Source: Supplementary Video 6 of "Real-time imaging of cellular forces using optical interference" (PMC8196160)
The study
The authors introduce WARP, which maps the forces cells exert by culturing them on a soft elastic layer between two semi-transparent gold mirrors. Reflection images at two rapidly alternating wavelengths are converted into maps of how far the top mirror is displaced vertically.

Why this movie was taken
It accompanies a long, continuous recording of primary cardiomyocytes from newborn mice (postnatal day 1-3), here a cluster of three cells. No drug treatment is mentioned. There is no fluorescent marker; colour shows surface displacement in nm (colour bar -180, black/blue, to 300, yellow/white). Left: false-colour displacement map. Right: three-dimensional rendering of the same data, with the displacement exaggerated. Recorded at 100 frames per second and slowed 10-fold; the printed clock runs from 0.00 to 12.81 s. Scale bar 20 µm. Cell outlines are not shown, and the caption does not say which sign means pushing into the surface.

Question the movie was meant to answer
How does the surface under the cluster move over time, where, and how do movements at different places and of different sizes relate to each other?

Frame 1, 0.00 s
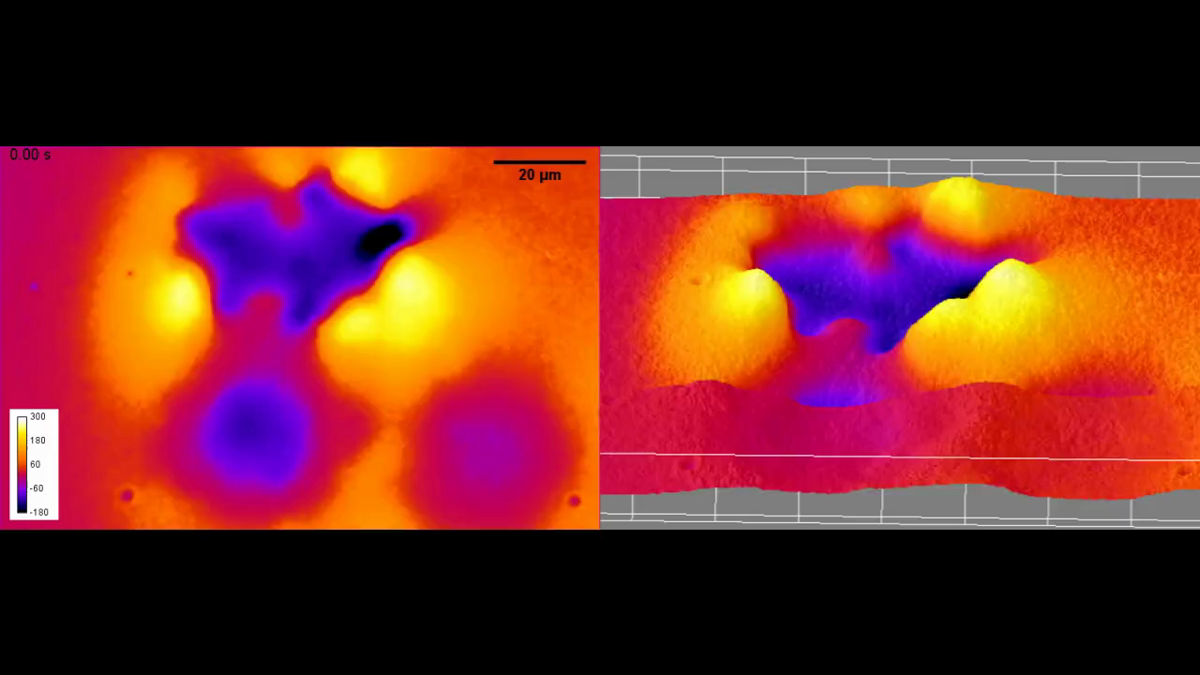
Newborn mouse heart cells, three in a cluster, are exerting force on a soft elastic layer that they will bend further each time they contract. In cardiomyocytes generally, an action potential admits calcium, the sarcoplasmic reticulum releases more, and myosin pulls on actin in the sarcomeres until calcium is pumped back and the cell relaxes. Myofibrils pass that tension through focal adhesions to the substrate and through intercalated-type junctions to neighbouring cells, which gap junctions can also couple electrically. With no label for calcium or sarcomeres, this movie reads only the mechanical output, at a rate fast enough to ask whether different sites move together and in proportion.

The cluster already holds the surface strongly deformed: a jagged, star-shaped low region, deepest near one tip at the bottom of the scale, lies against high lobes well above 180 nm. Such steep pairing of opposite displacements suggests contractile tension anchored at adhesions, probably lifting the surface near the cell edges and pressing it down beneath the cell bodies, though the sign is not stated. Two smoother, rounded low areas nearby may lie under rounded, less spread cells, but no outlines confirm this. One frame cannot separate resting tension from a beat in progress.

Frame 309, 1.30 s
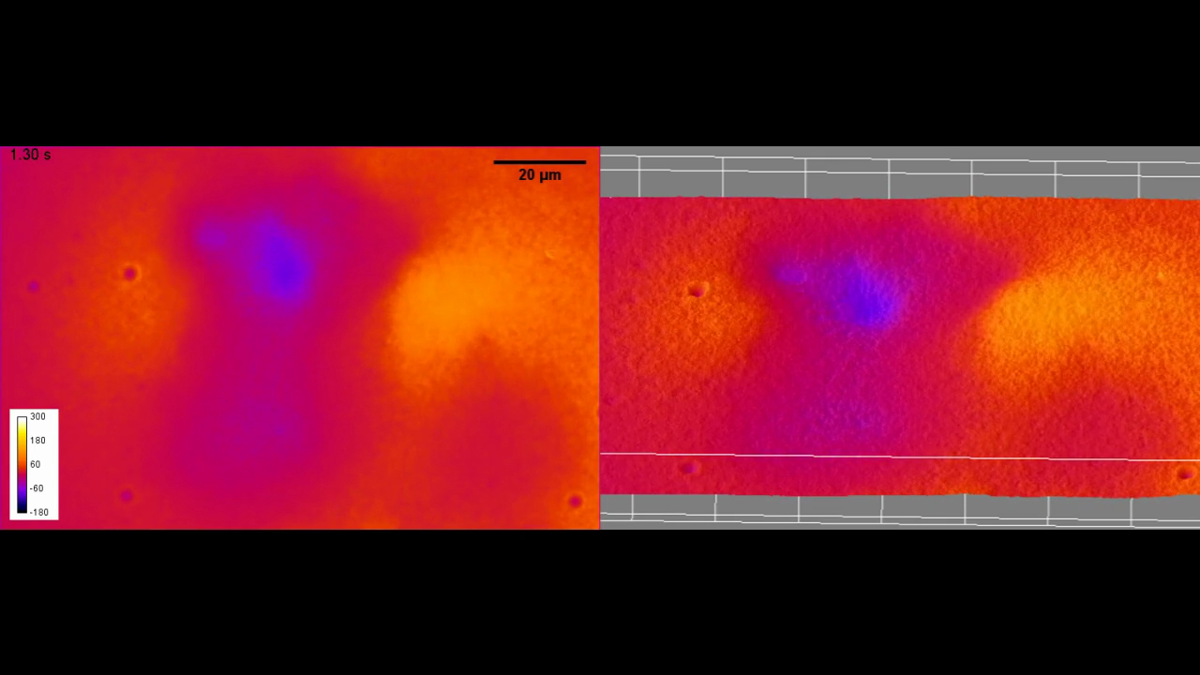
The cluster beats three times here, about 0.3 s apart (strongest near 0.31, 0.58 and 0.92 s), so the strong deformation at 0.00 s was an earlier contraction already relaxing. In each beat the star-shaped site and both neighbouring lows deepen together into angular shapes bordered by steep highs, with nearly the same outlines, as expected if the same myofibrils pull on the same adhesions each time. The lows are round only while tension falls, as at 0.00 and 0.64 s, when the star still holds its jagged shape. They therefore belong to fully active cells that let go slightly earlier, and my idea that they are poorly spread cells is wrong.

A small spot in the low below the star presses down first at 0.20 and 0.82 s, just before the whole cluster contracts, so these beats may begin in that cell. Recovery between beats is incomplete: the star's centre stays about 80-90 nm down at 0.20 and 0.82 s, probably from residual tension or slow recovery.

The cells then relax further. At 1.26 s the arm of the star opposite its deepest tip contracts alone, with a small high at the nearby edge, and has largely faded by 1.30 s. This may be a confined calcium release, which the map cannot show.

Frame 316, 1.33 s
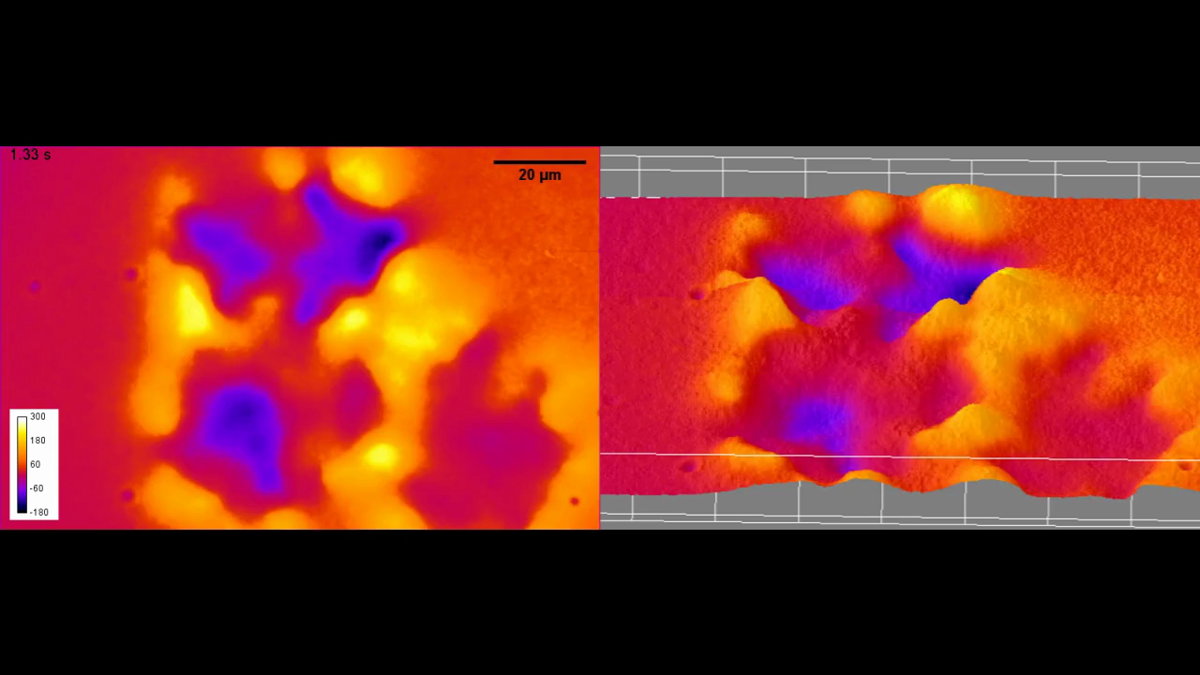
All the active parts of the cluster go from nearly slack to strongly contracted within about 30 ms. The star-shaped site, the two neighbouring lows and a shallower angular basin beside them all appear together, each bordered by its own steep highs, so passive drag from one contracting cell is an unlikely explanation. A single action potential crossing gap junctions in a few milliseconds, then releasing calcium in every cell, would fit, though voltage and calcium are unseen.

The local pull in the star's opposite arm had mostly faded before this beat, so it came shortly before it without growing steadily into it. The shallower basin has only begun to deepen while its edge highs are already tall, so adhesions there seem to load before its cell body presses down.

There are more lows than the three cells, so one low need not mean one cell; a cell may press at several places between its adhesions. The star is again deepest at the same tip, consistent with stable anchorage. Whether force has peaked is not yet clear.

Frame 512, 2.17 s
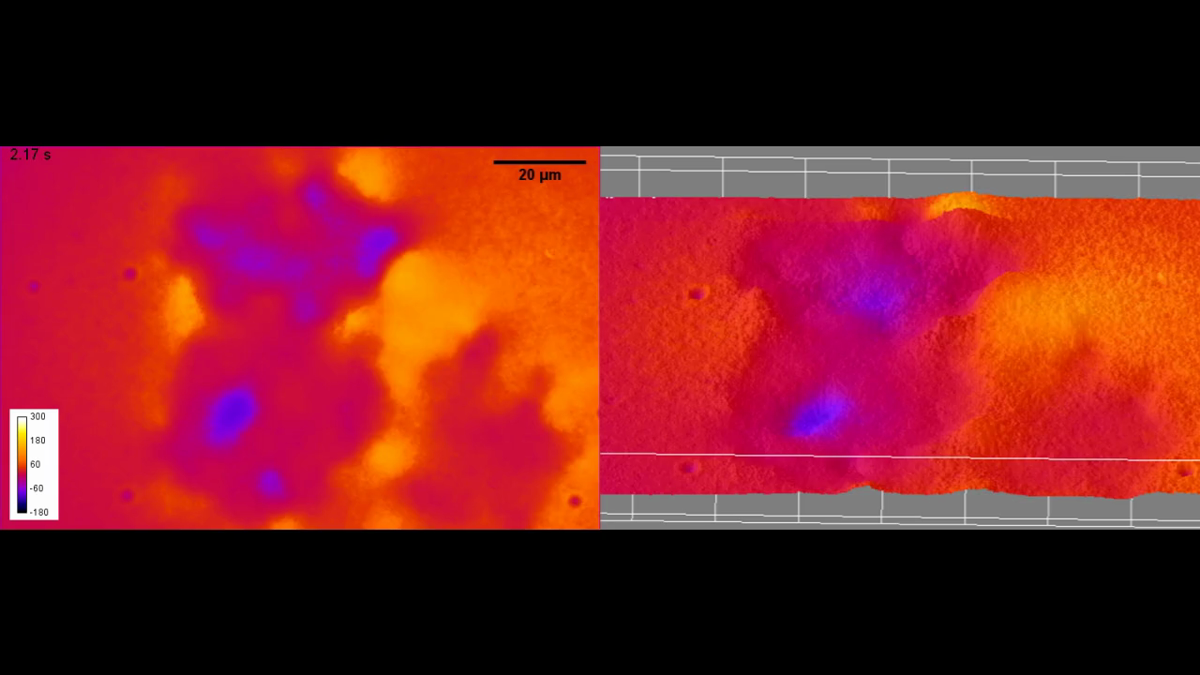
The cluster completes two beats and is starting another. The contraction at 1.33 s was still rising: it is strongest near 1.39 s and relaxed by 1.50 s, and a second beat of about the same size peaks near 1.77 s, slackens by 1.91 s and flattens further by 2.04 s. Each fall is fast at first, then slow, suggesting a quick loss of myosin tension followed by residual decay as calcium is cleared. The last four intervals range from about 0.3 to 0.5 s, so the pacing is fast but not steady, and its source is unseen.

At each peak the lows deepen and the highs exceed the top of the scale together, as balanced pulling through shared adhesions would predict. The star becomes one trough. With two separate basins below, that makes three active regions, which could match the three cells.

Parts of single cells also contract alone between the beats: the star's upper arm at 1.66 s, just before the second beat, and again at 1.94-1.97 s, then weakly the arm opposite the usual tip near 2.00 s. A spot in the basin below the star presses down from 2.11 s. At 2.17 s angular outlines return shallowly everywhere with that spot deepest, so this is an early beat onset, probably led by the lower cell.

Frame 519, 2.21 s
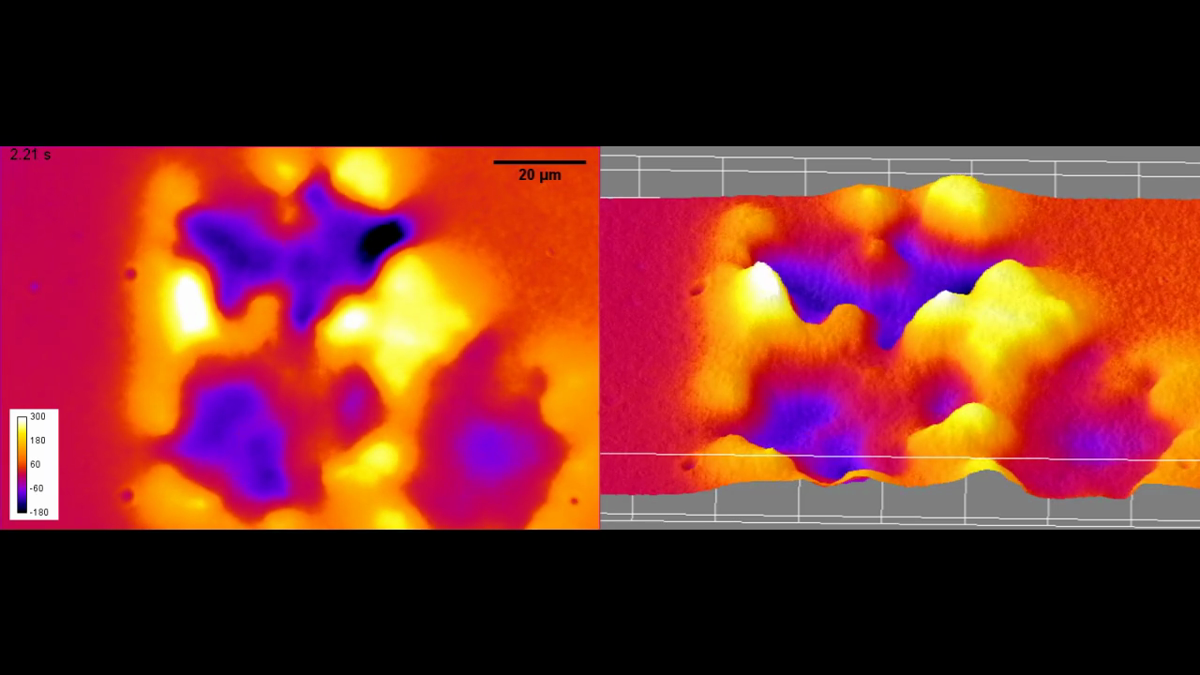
All three parts of the cluster drive into another contraction within 40 ms, which confirms the 2.17 s frame as early activation. Tension rises much faster than it fell after 1.77 s, as expected if calcium is released abruptly, recruiting myosin across many sarcomeres at once, but pumped away more slowly. This beat follows the last by nearly 0.5 s.

The regions rise together but not equally. The star passes the bottom of the scale at its usual tip while its flanking highs approach or exceed the top, although the basin below was the first to press down. So the site that leads is not the one that deforms most, and depth alone cannot rank the cells' forces, because anchorage and the shape of each cell also set how far the surface moves. In that basin, the spot already low at 2.17 s mainly widens and joins its neighbour, suggesting that contraction adds load around a site already pressed down. A small low beside it may be another pressing site of the same cell. The third basin deepens only moderately, near its centre.

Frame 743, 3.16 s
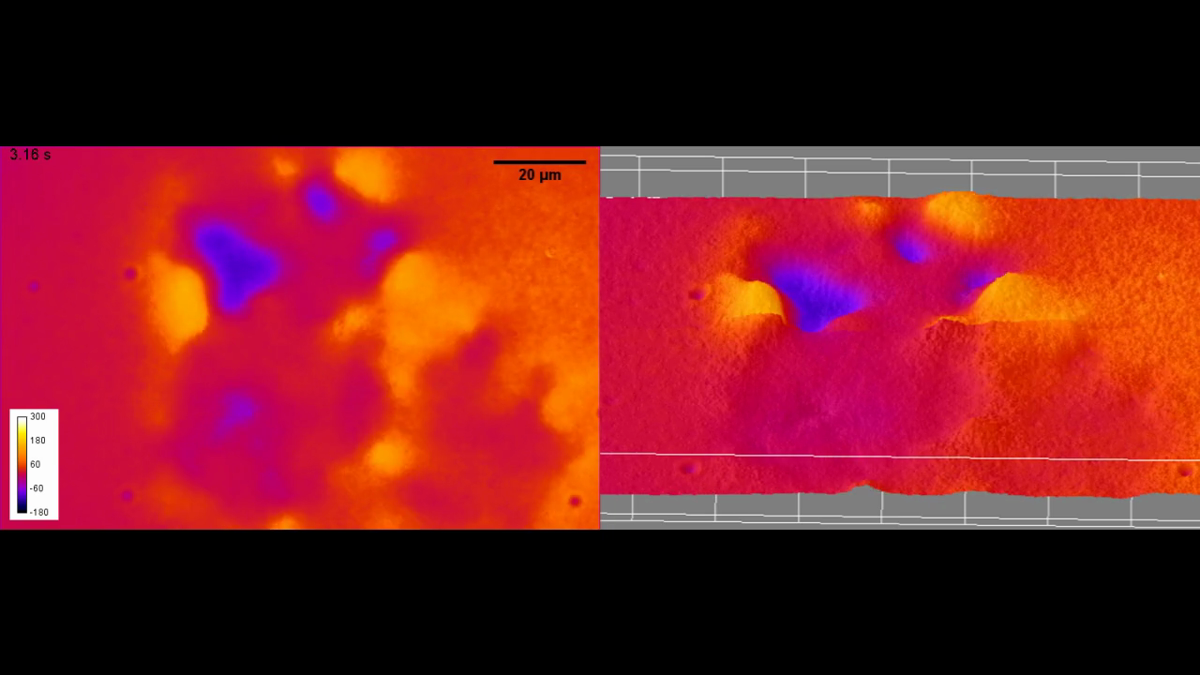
The cluster pauses here for far longer than between its previous beats, then begins contracting again. After the 2.21 s contraction, the steep lobes soften into smooth dips and rises by 2.35 s and are mostly gone by 2.52 s; part of the basin below the star contracts weakly alone at about 2.41-2.45 s, without a beat following. The surface then flattens only slightly until at least 2.99 s. About a second separates these beats, against 0.3-0.5 s before. Neonatal cardiomyocytes often beat spontaneously and irregularly in culture, so a delayed pacemaker is plausible, though a failed excitation is possible. The remaining central dip and neighbouring rise probably reflect resting tension or slow recovery of cells and substrate.

At 3.13 s the star's arm opposite its usual deepest tip contracts strongly alone, more than 100 nm down, with a high of similar size at the edge about 13 µm away, while the rest of the cluster is still slack. By 3.16 s deformation has spread to familiar anchorages everywhere, with this arm still strongest. The beat is therefore first seen mechanically in the star's cell, whereas the last one was first seen in the basin below. The leading site can shift between cells, perhaps because different sites reach threshold first.

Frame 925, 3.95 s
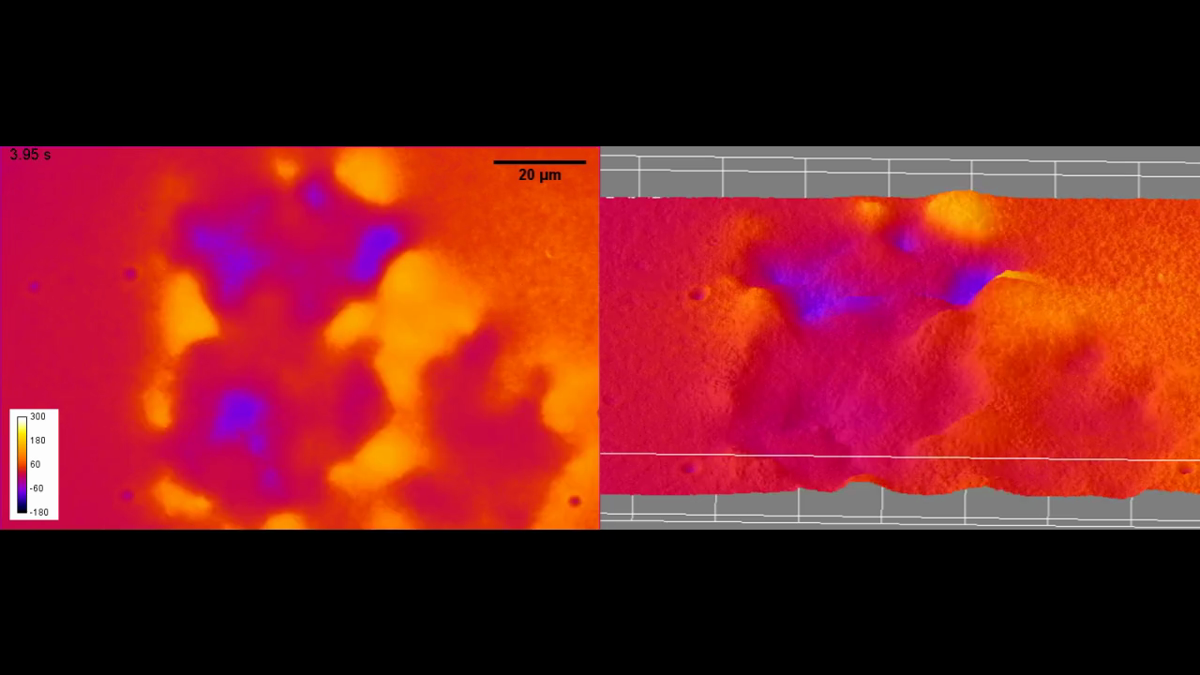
The cluster completes the beat begun at 3.16 s, rests, and is entering another by 3.95 s. At 3.26 s all three regions contract strongly: the star again passes the bottom of the scale at its usual tip, so the opposite arm's lead did not last. Steep lobes are gone by 3.40 s, and the surface then flattens slowly until 3.67 s.

At 3.77-3.80 s only one small site, in the star's upper arm, presses down while the rest of the cluster stays slack. Part of one cell is contracting alone, perhaps through local spontaneous calcium release. It fades by 3.84 s, but at 3.87 s the arm opposite the usual tip begins to press, and by 3.91 s it is about 100 nm down with a tall paired high at the edge. This is the same lead as at 3.13 s. Two separate sites in one cell thus contract in turn before the beat; whether the first helps to excite the second is uncertain.

By 3.95 s activation has spread to all three regions. The usual tip and the lower basin are already deeper than the arm that led, so its early pull eases as the rest of the cluster loads. The rhythm remains irregular.

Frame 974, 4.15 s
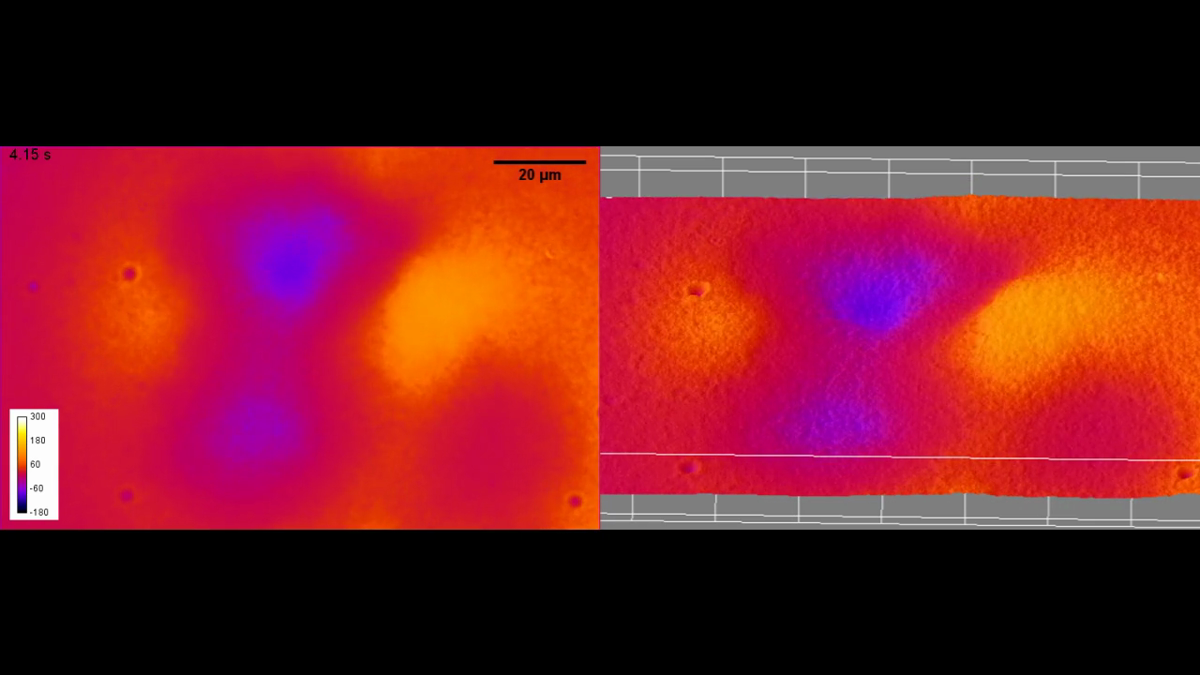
The cells complete the beat that was starting at 3.95 s, confirming that frame as an onset. All three regions contract strongly by 4.01 s, nearly 0.8 s after the previous peak, so the intervals remain uneven. The basin below the star passes the bottom of the scale, as it did in several earlier beats, deepest around the two spots already pressed at 3.95 s.

Relaxation is less synchronous. By 4.08 s the two lower basins are smooth and rounded, while the star keeps its jagged outline and deepest tip until about 4.11 s. The steep highs around the lower basins collapse first, roughly 50 ms before the star's lows, and the third basin lets go about 30 ms before the star. The star's myofibrils probably hold tension slightly longer, perhaps through slower local calcium removal. At 4.15 s the tip has faded, leaving a rounded central dip beside a broad rise. Local pulling at adhesions therefore seems to vanish first, while the smoother remainder may reflect residual tension or slower recovery of the cell and substrate.

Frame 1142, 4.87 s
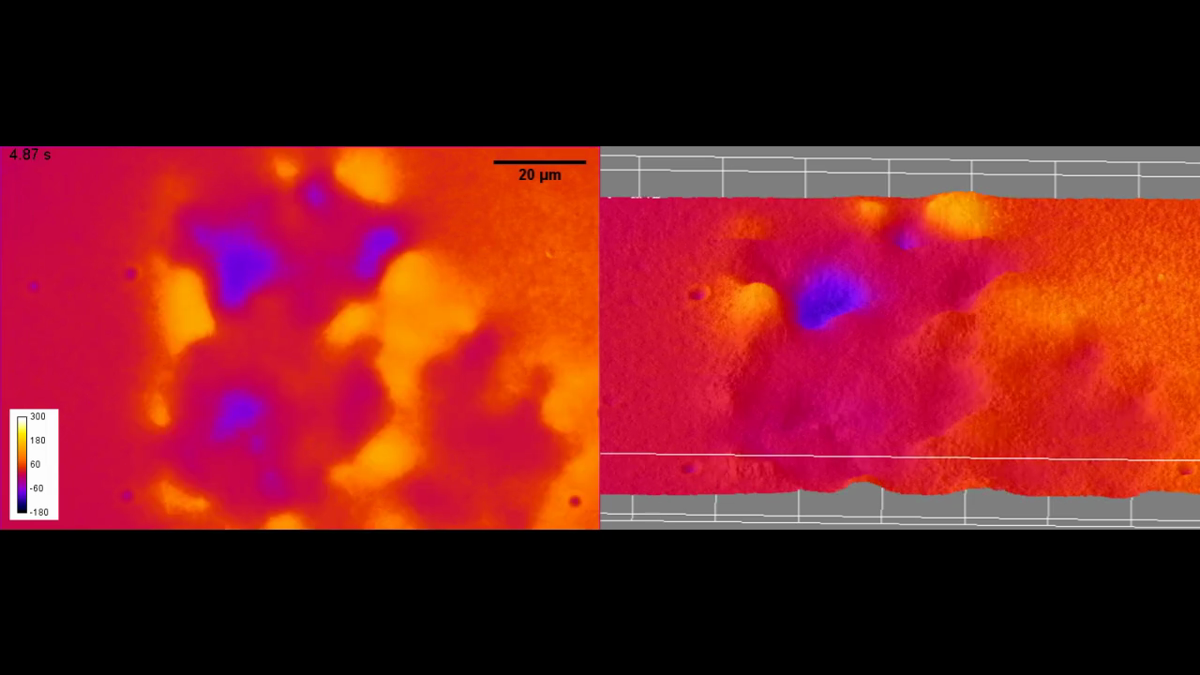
The cells rest through most of this interval, then enter another beat by 4.87 s. The smooth dips and rises shrink until about 4.39 s and then change only slowly. The lower dip almost vanishes, but one beneath the star's centre persists beside the broad rise, so it probably reflects steady resting tension or cell shape as well as slow recovery.

At 4.49 s the star's upper arm presses down alone again, more weakly than at 3.80 s, and it is slack within about 30 ms with no beat following by 4.72 s. So this kind of local contraction does not reliably trigger beats. It may be a calcium release confined to part of one cell, or a local oscillation of the sarcomeres themselves.

At 4.83 s the arm opposite the usual tip contracts strongly alone, with its paired high at the edge, and by 4.87 s angular deformation has returned at the familiar anchorages in all three regions. The same arm led the two previous beats. The star's central dip flattens meanwhile, suggesting that early tension shifts load toward adhesions. The rendering, which lags slightly in parts, still shows mainly this arm deep.

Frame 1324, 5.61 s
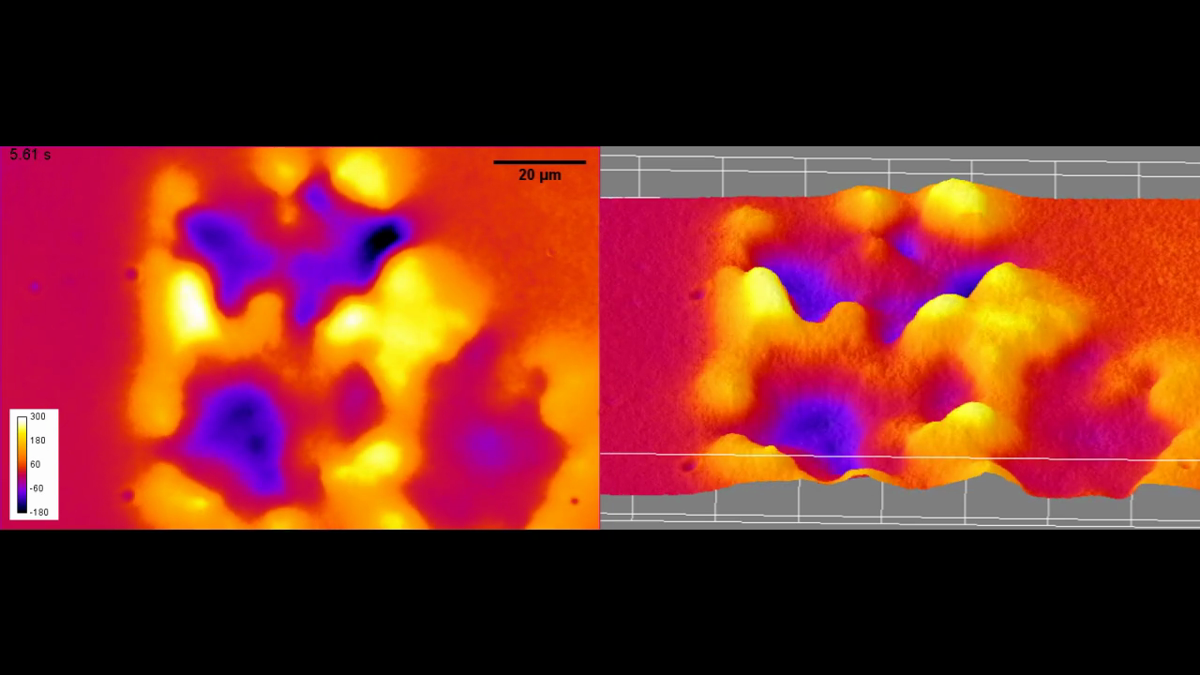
The cluster finishes one beat, rests for about 0.4 s and contracts again. The first beat is strongest near 4.93 s, and by 4.97 s relaxation has begun unevenly: the two lower basins are deep but already rounding, while the star stays jagged and passes the bottom of the scale at its usual tip. This repeats the order after 4.01 s, so the star's cell probably does hold tension longer. By 5.10 s only smooth dips and a broad rise remain, and they fade slowly.

At 5.51-5.54 s the star's upper arm presses down faintly alone. At 5.58 s the arm opposite the usual tip is far deeper than anything else, with a tall paired high at the edge, while only faint outlines appear around the other regions. All regions contract strongly by 5.61 s. The upper arm followed by the opposite arm is the sequence seen before 4.01 s, so the star's cell may be where these beats start, or it may simply respond first to an unseen pacemaker.

At 5.61 s sharp highs separate the star from the basin below, unlike the broader pattern at 4.97 s, suggesting that adhesions load locally before force spreads.

